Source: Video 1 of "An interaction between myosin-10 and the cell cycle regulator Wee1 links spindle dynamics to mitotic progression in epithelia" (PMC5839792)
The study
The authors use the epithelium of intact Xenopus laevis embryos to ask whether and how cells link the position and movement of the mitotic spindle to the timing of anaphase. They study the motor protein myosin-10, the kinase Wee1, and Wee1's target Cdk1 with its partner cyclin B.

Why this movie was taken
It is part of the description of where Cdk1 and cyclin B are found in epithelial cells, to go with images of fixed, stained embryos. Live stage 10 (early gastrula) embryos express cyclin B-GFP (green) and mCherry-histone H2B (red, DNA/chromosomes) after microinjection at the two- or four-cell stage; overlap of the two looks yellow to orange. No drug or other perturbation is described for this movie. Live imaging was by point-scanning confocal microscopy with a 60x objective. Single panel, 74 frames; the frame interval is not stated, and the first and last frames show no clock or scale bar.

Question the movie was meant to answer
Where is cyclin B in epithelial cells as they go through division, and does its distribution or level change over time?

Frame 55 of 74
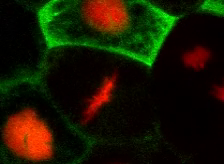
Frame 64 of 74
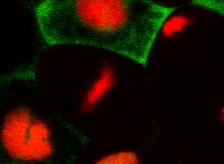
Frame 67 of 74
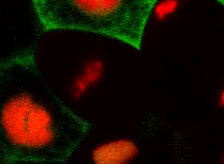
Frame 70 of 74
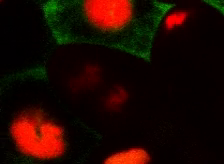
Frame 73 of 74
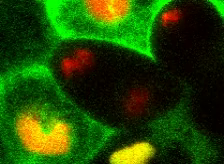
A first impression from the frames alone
The spindle keeps rocking and approaching the cortex after the cyclin B reporter has disappeared. Seen: with the reporter near background, the plate still flattens and steepens twice, and its lower end comes close to the lower-left border around frames 58-62, then withdraws before separation. Known: metaphase spindles in this tissue rotate and move before anaphase, and Cdk1 regulates cortical force generators. Inference: rocking may not need high cyclin B-Cdk1, or falling Cdk1 may itself release cortical pulling. If so, cyclin loss does not mark the end of spindle positioning, which bears directly on the study's question.

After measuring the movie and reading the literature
Spindle keeps rocking after cyclin B label fades
In one of one measurable frog-embryo skin cell, the chromosome plate still swings by 10-19 degrees during the few minutes between loss of its cyclin B label and chromosome separation.

What cannot be tested comes first: poles are unlabelled, there is one plane at 30-s intervals, Cdk1 activity is not measured, and only 1 of 1 measurable cell shows the effect. The right neighbour repeats the order, reporter loss then separation, but its few uncropped frames show no clear rocking.

Frog epithelial spindles are known to rotate and then oscillate before anaphase. In the central cell of Video 1, cytoplasmic cyclin B-GFP falls to 2% of a neighbouring nucleus at frame 56 and to display black by 58. Green on the plate lasts longer, reaching the bleed-through level of reporter-poor chromatin at about frame 60. Separation follows at 67-69. In between, the plate angle turns at 59, 61, 62, 63 and 65, by 12-19 degrees, with an error of 2-3 degrees and little movement of neighbours. A further swing at 65-67 coincides with a field jump and is not counted. So the rocking is real and outlasts the visible reporter.

Its size shows no detected change: after-minus-before is +0.8 or +2.0 degrees per frame depending on the window, with limits from about -3 to +7. This cannot exclude a moderate increase, so the idea that falling Cdk1 releases cortical pulling (known NuMA regulation) is neither supported nor ruled out.

The cortical approach does not hold up as stated. The plate's edge nears the border at 54-59, while reporter is still fading; only its withdrawal comes after. The centroid does shift about 4 um, but tip distance follows visible plate length (rho -0.85), so tilt or focus exaggerates it. The moving part is the plate edge, not a pole, so it is not the paper's kind of contact.

The simplest account is normal oscillation running to anaphase while the reporter is degraded earlier. Evidence against a general reading: this plate lasts about 25 min at the stated interval, against about 6 min in controls, so overexpression or light damage may have stretched the gap. Endogenous cyclin is unlabelled, and black is clipped.

The source paper already states complete depletion before anaphase and shows control oscillation up to anaphase. It does not align the two in what I read, and Fig. 3F skips the interval. In fly and human cells cyclin B1 remains into anaphase. What is left as new is one cell in which both facts are seen together, a mild tension with the model that contacts deliver cyclin B-Cdk1 to junctions.

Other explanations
(1) Tilt, focus or drift only. Drift excluded for swings at 59-65; angle is not tied to length, but tip distance is (rho -0.85), so tilt or focus probably exaggerates the cortical approach. As an explanation of all motion: 0.15.
(2) Falling Cdk1 boosts cortical pulling. Known in outline: Cdk1/cyclin B phosphorylation keeps cortical NuMA low (PMC6240335). Predicts larger swings after loss; measured change +0.8 to +2.0 deg per frame with limits including zero and +7, so neither shown nor excluded: 0.12.
(3) Active cyclin B-Cdk1 remains, from unlabelled endogenous cyclin or signal under the clipped black level. Compatible with the best explanation; it defeats the reading that rocking needs no Cdk1. About 0.5; cannot be tested here.
(4) Reporter overexpression or light damage gives an abnormal long metaphase and an abnormal gap. Consistent with about 25 min plate duration; cannot be tested here.

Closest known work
Nearest: PMC5839792 (opened), the source paper: same movie; states early cyclin loss and, separately, oscillation up to anaphase. Left as new: only that both are seen in one cell, with swings continuing after loss. Larson and Bement 2017, which it cites for the oscillation, was not found and not read.
PMC6706241 (opened, passages): cyclin B1 stays detectable into anaphase in fly and human cells, including fly follicular epithelium; here it goes earlier; spindle rocking is not its subject in the passages read.
PMC6168559 (opened, passages): mouse oocytes, Cdk1 inactivation triggers actin-driven spindle migration at and after anaphase onset; different motion and stage.
PMC6240335 (opened, passages): Cdk1/cyclin B limits cortical NuMA and dynein in metaphase; mechanism only.
PMC5053539 (opened, passages): Cdk1 sites in worm LIN-5 and pulling forces; mechanism only.
Nine searches of titles and abstracts found no epithelial rocking aligned to cyclin B loss; full texts were not searched.

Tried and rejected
Drift as cause of the 59-65 swings (rejected). Threshold and pixel noise (rejected). A rise in rocking after loss (not detected, but not excluded). Plate green at 60-66 as remaining cyclin (mostly explained by bleed-through). Approach to cortex after reporter loss: not kept, because the near tip is already at 9-10 px by 57-59 while reporter is still on the plate, and tip distance follows plate length. Third swing 65-67: dropped from the clean count because of the field jump. First tip-distance measure pinned at its 4 px floor for most frames before 50 and discarded there; a fitted border line replaced it. First tracker chose the wrong object in frame 1 and no plate at 68-72. Video 2 as a quieter comparison: 2.8-4.1 deg per 30 s, but smoothed tubulin in another cell, so only a rough check. Right neighbour as second case: no clear rocking.

